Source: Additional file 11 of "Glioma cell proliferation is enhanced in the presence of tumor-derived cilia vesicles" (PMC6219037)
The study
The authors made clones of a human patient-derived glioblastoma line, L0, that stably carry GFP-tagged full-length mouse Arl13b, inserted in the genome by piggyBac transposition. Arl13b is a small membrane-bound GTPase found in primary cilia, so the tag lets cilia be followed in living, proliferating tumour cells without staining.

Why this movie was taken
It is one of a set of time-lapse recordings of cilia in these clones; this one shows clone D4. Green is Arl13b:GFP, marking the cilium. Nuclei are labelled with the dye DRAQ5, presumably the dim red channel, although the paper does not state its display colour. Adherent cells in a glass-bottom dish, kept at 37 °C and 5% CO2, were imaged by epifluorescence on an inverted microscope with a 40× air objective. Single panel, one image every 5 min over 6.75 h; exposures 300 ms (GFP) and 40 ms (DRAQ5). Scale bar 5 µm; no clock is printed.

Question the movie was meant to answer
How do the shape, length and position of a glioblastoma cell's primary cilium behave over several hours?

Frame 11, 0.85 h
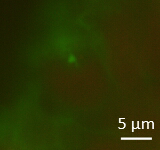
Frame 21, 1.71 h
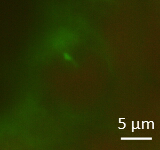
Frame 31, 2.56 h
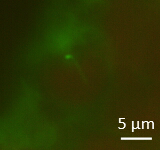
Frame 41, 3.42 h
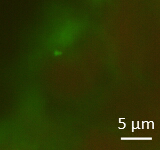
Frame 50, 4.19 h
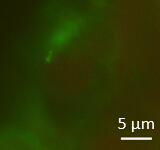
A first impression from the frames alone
The cilium folds back into a hook just before it separates, and the break seems to fall along the thin process, not at the neck of the bulb. Frames: at 2.56 h the process leaves the bright body at a bend. At 2.65 h the body has turned back so that the junction forms a hook. By 2.82 h the body is separate and carries a thin stalk of about 1 µm pointing toward the patch, while the long process is nearly gone from focus. Inference: the bright piece appears to keep part of the shaft beyond the hook, so separation may have occurred at or past the sharpest bend. Local curvature or tension could set the cut site. Established knowledge: cilia in other cells can shed tips by an actin-dependent process, so folding before a cut would be informative. One 5 min interval hides the event itself, and a connection too thin or out of focus to see could persist.

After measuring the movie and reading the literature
Cilium tip swivels into hook, then detaches
In one glioblastoma cell (one event) the bright end of a cilium swung round by about 145 degrees in 45 minutes and came apart from its thin stem part-way through the turn, at or near the bend; whether the bending caused the break was not tested.

What was not tested comes first. No basal-body, axoneme or actin marker was imaged, in one focal plane at five-minute steps, so polarity, true scission and cause cannot be settled. The findings concern one event in one cell.

The hook is real. A bright Arl13b:GFP body lies beside the perinuclear patch, and a thin process lengthens from it to about 5 µm. In frame 32 body and process meet at a sharp apex. Five minutes later they are separated by about 2 µm of background-level signal. Drift and repeated frames do not explain this.

Measurement changes the description in three ways. First, the hook is a snapshot: the body turns in one direction from +46 degrees in frame 27 to -100 in frame 36, and the break falls mid-turn. It had turned slightly the other way in frames 24-27. Second, the process does not simply vanish. In frames 32-36 its far end is nearly fixed while the broken end swings, as an anchored shaft would, although it also fades, so defocus contributes. Third, the stalk on the bright piece lies on the former junction side and moves off with it, so it is not a patch tubule. But it is 2.5-3 times brighter than the process, and the body's total light is only roughly constant. It may be the bright rod coming into plane. A break at or near the bend is supported; a retained length of thin shaft is not established.

Other movies give mixed evidence. A hook preceded release in 1 of 5 opened. In Additional file 4 a hooked cilium lost its arm near the bend, after about 2.7 hours mostly hooked and a brief straightening. Four others show no hook, but at ten-minute sampling a brief one could be missed; both five-minute D4 movies show hooks. The present cilium was also kinked in frames 1-2 without breaking. So hooking is not sufficient for a cut, and whether it helps is open.

The authors report this event as excision of a vesicle about 1 µm long and cite the movie for scission away from the tip. In the passages read I found no swivel, hook or pivoting remnant. Ciliary fission, flow-driven bulb release and kinked bending are each known.

My reading, about 60%: ordinary release of an elongated tip piece that was swivelling about a flexible junction. The reverse reading, a short cilium shedding a membrane extension, keeps about a third, because the body stays near the patch and the thin end advanced before the break.

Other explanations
Probabilities are per question and do not sum to 1.
1) Reverse polarity: the bright body is a short cilium on the cell and the process is a distal membrane extension, shed and stuck at its far end. About 33%. For: body near patch, thin end advancing, body later a persistent rod of about 2 µm. Against: polarity in the other movies.
2) Stub is projection: a rod of about 2 µm seen partly end-on came into plane, so no shaft was kept and the break was at its neck. About 45%. For: lobe 2.5-3 times brighter than the process, total light roughly unchanged. Against: it lies on the junction side, joining an apex already visible in frame 32.
3) Bending or local curvature sets the cut. About 15-20%. For: timing here; arm lost near the bend in Additional file 4; hook in 2 of 2 five-minute D4 movies. Against: about 2.7 h of mostly hooked, uncut frames in Additional file 4; uncut kink in main frames 1-2; no hook in four movies, weakened by 10 min sampling.
4) A dim or defocused link persists. About 10%. Against: gap at background and separate movement for about 30 min.
5) Separate tubule of the patch. Under 5%: the lobe leaves with the body.

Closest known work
Nearest opened: PMC6219037 (source; passages): reports this same excision. Left as new: the swivel, the hook midway through it, and the pivoting remnant, in one event.
PMC8789910 (opened, passages): PIP2-driven ciliary fission in NIH3T3, tip vesicle leaving a shortened cilium, actin-dependent; no bend at the cut in the passages read.
PMC6699714 (opened, passages): whole-cilium shedding; asks whether the decapitation machinery acts at the base and other sites along the cilium; different site.
PMC7435257 (opened, passages): flow bends cilia, changes bulb shape, and fluid force can release bulbs; imposed flow, not spontaneous turning.
PMC3555858 (search abstract only): primary cilia deflect smoothly, by rigid rotation, or in a hinged or kinked pattern; no cutting.
PMC7105448 (abstract only): cilium stiffness and actomyosin-driven basal-body motion.

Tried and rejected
Drift, repeated frames and brightness jumps as causes of the hook: rejected. Patch tubule: rejected. Process merely vanishing: rejected as the whole story, though it does fade. Automated nuclear centroid: follows the red background, not used. Light balance: too noisy near the patch to say how much shaft was kept. Automatic process length in a check (1.8-4.1 µm, frames 26-32) is cut short by its mask; a check traces are used instead. Frame 37 axis (SD 26 deg, kinked body) excluded. Hook as a regular prelude to release: not shown.

